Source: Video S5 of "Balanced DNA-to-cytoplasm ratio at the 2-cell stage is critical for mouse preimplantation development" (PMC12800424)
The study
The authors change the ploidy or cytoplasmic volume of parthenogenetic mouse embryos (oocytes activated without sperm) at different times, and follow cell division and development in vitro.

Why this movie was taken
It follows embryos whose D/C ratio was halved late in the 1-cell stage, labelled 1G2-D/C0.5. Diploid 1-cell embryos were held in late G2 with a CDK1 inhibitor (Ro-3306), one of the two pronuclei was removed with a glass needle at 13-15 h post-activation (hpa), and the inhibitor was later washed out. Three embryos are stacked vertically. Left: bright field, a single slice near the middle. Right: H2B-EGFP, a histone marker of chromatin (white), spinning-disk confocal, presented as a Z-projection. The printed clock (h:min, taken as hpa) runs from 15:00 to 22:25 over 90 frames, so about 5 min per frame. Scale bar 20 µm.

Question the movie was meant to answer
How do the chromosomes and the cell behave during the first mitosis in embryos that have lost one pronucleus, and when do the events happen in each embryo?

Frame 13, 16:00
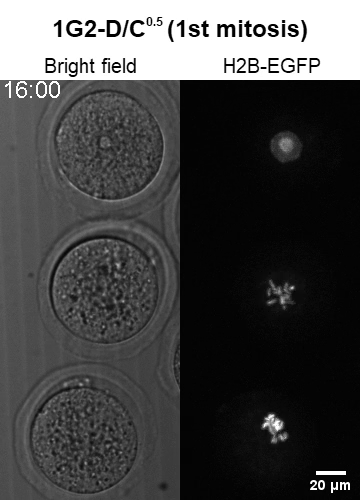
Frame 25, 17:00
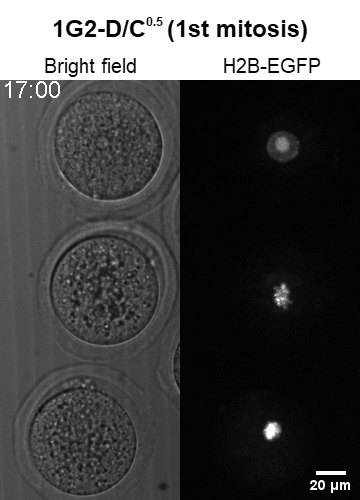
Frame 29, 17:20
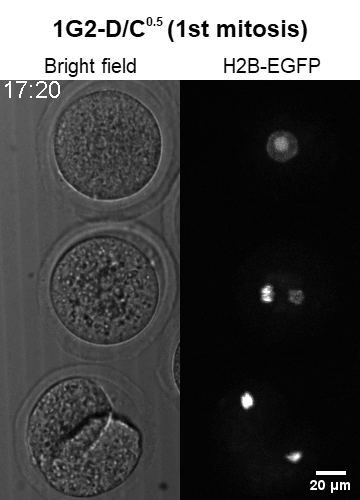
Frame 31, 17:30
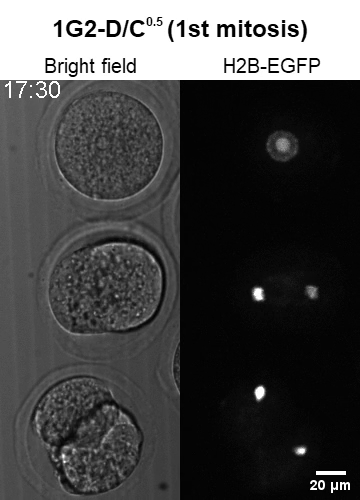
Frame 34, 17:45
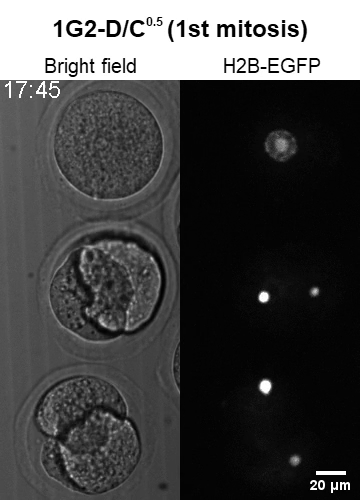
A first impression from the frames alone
Mitosis lasts about the same time despite a late entry and a much shorter gathered phase in the top embryo. Seen: envelope breakdown to anaphase takes about 90 min (bottom), 95-100 min (middle) and 105 min (top), although the top embryo enters almost 2.5 h late. Its chromosomes are drawn in for only about 15 min before they separate, against roughly 35-50 min in the others. Known: in normal mouse zygotes slow APC/C activation, more than the spindle checkpoint, sets much of the long first mitosis. Inference: anaphase follows a cytoplasmic timer started at envelope breakdown, not a fixed wait after alignment, and halving the DNA does not obviously change it. If so, an embryo that congresses slowly loses its safety margin. Only three embryos, with no matched control in the movie.

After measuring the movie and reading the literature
First mitosis keeps normal length after pronucleus removal
Three of three filmed mouse one-cell embryos that had lost one of their two nuclei took about 85 to 100 minutes from nuclear breakdown to chromosome separation, much as published for ordinary zygotes, although one started almost two and a half hours late and its chromosomes looked tightly gathered only briefly.

The tests that would show a timer cannot be run here: there is no sham or diploid first mitosis, no readout of cyclin or checkpoint, and no three-dimensional data. What follows covers three embryos only.

The embryos lost one of two pronuclei in late G2. In 3 of 3, the time from chromatin collapse (envelope breakdown) to two separate masses was 85-100 min: bottom 85, middle 95-100, top 100, each about ±5. The top embryo entered 145 min late, perhaps through uneven surgery or inhibitor recovery; that is inference.

In 1 of 3, the top embryo, chromosomes looked tightly gathered only briefly. Under 40 definitions the top was shorter than the bottom in all 40 and than the middle in 37, with 3 ties. At a 3.0 µm cutoff it was tight for 0-20 min, against 30-35 in the bottom and 45-55 in the middle. The order of those two is not stable: bottom was shorter in only 26 of 40. Two strict settings of an earlier, looser count even reversed top and middle.

Tight in projection is not the same as aligned. The top embryo is also tight just after breakdown, as a clump, and its later rosette may be a plate seen partly end-on. Tilting a plate of the middle embryo's size reproduces the top's spread at frames 52-56, but frames 50-51 are too wide for it, and spread also shrinks across the axis. Some real gathering is likely; how late full alignment came is unknown.

The length is ordinary. In the nearest paper opened, control zygotes take a median 96 or 111 min, 87 or 99 min under Mps1 inhibition, with cyclin B1 loss beginning about 48 min after breakdown. A second study finds no significant effect of that inhibitor, but also that zygotes arrest without a spindle and that securin loss follows plate formation. So the idea of a clock from breakdown exists, and so does evidence that it heeds the spindle. Three embryos cannot choose between them, and their 15 min range could be chance.

The source paper calls this mitosis normal in over 90% of 27 embryos (Fig. S5A) and plots durations only for the second mitosis (Figs S2C, S4D, S5C). What remains new is small: a similar first-mitosis duration in three embryos made haploid late.

Verdict: observation confirmed, with slightly shorter times; the timer is untested; a lost safety margin is unsupported, as 3 of 3 divided. The decisive test is fine 3D imaging of many sham and enucleated embryos, with and without Mps1 inhibition.

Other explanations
1. Viewing geometry (about 50% for the short gathered phase): the top plate is seen partly end-on at f52-55, then tilts. For: tilt alone reproduces f52-56, arms radiate around a compact centre, coarse z. Against: f50-51 are too wide for such a plate, spread also shrinks across the axis (4.8 to 3.6 µm), and anaphase is near in-plane (46.8 µm at f60; bottom 49.0).
2. Checkpoint-coupled anaphase (about 30%): kinetochores may be attached before tightening is visible. For: nocodazole arrest, and the slowest gatherer took 100 not 85 min. Against: Mps1 inhibition shortens zygotic mitosis only 9-12 min.
3. Chance similarity of three embryos at 5 min sampling (about 25%): their 15 min range is close to the published 17-18 min interquartile spreads.
4. Late entry from uneven surgery time and inhibitor recovery (about 60%) or an intrinsically slow embryo; neither tested.
(1-4 are not mutually exclusive.)

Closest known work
Nearest: PMC5575289 (opened). Same: zygote NEBD-anaphase 96-111 min; cyclin B1 loss starts 48 min after NEBD and its delay correlates with duration (R=0.67); Mps1 inhibition gives 87-99 min. Differs: unreduced DNA, and no alignment-anaphase correlation in the passages read. Left as new: only that 3 of 3 embryos made haploid in late G2 show a similar duration.
PMC10965688 (opened): zygote mitosis about 1.8 h, not significantly changed by reversine; low kinetochore Mad1; but nocodazole arrests and securin loss follows plate formation. Diploid zygotes.
PMC10889803 (opened): review on cell size and checkpoint; says Mad2, Bub3 and BubR1 depletion speeds the first mitosis, an opposing result, from PMC3123354 (not opened).
PMC12800424 (source, opened): second-mitosis durations only.
Sikora-Polaczek 2006 and Vázquez-Diez 2019 are known only as citations, not read.

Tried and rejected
Repeated frames: none. Spindle in bright field to settle tilt: not visible. 40 definitions of 'gathered': top shortest or tied in all, but bottom-middle order unstable, 26 of 40; my earlier statement that the full order top < bottom < middle holds is withdrawn. Tilt model: fits f52-56, fails f50-51. First-mitosis controls: none in mmc2 or mmc7. Literature: no haploid or enucleated first-mitosis duration found. Rejected: a demonstrated cytoplasmic timer, and a lost safety margin, since 3 of 3 embryos separated two masses and divided into two (whether single chromosomes were missegregated was not tested).

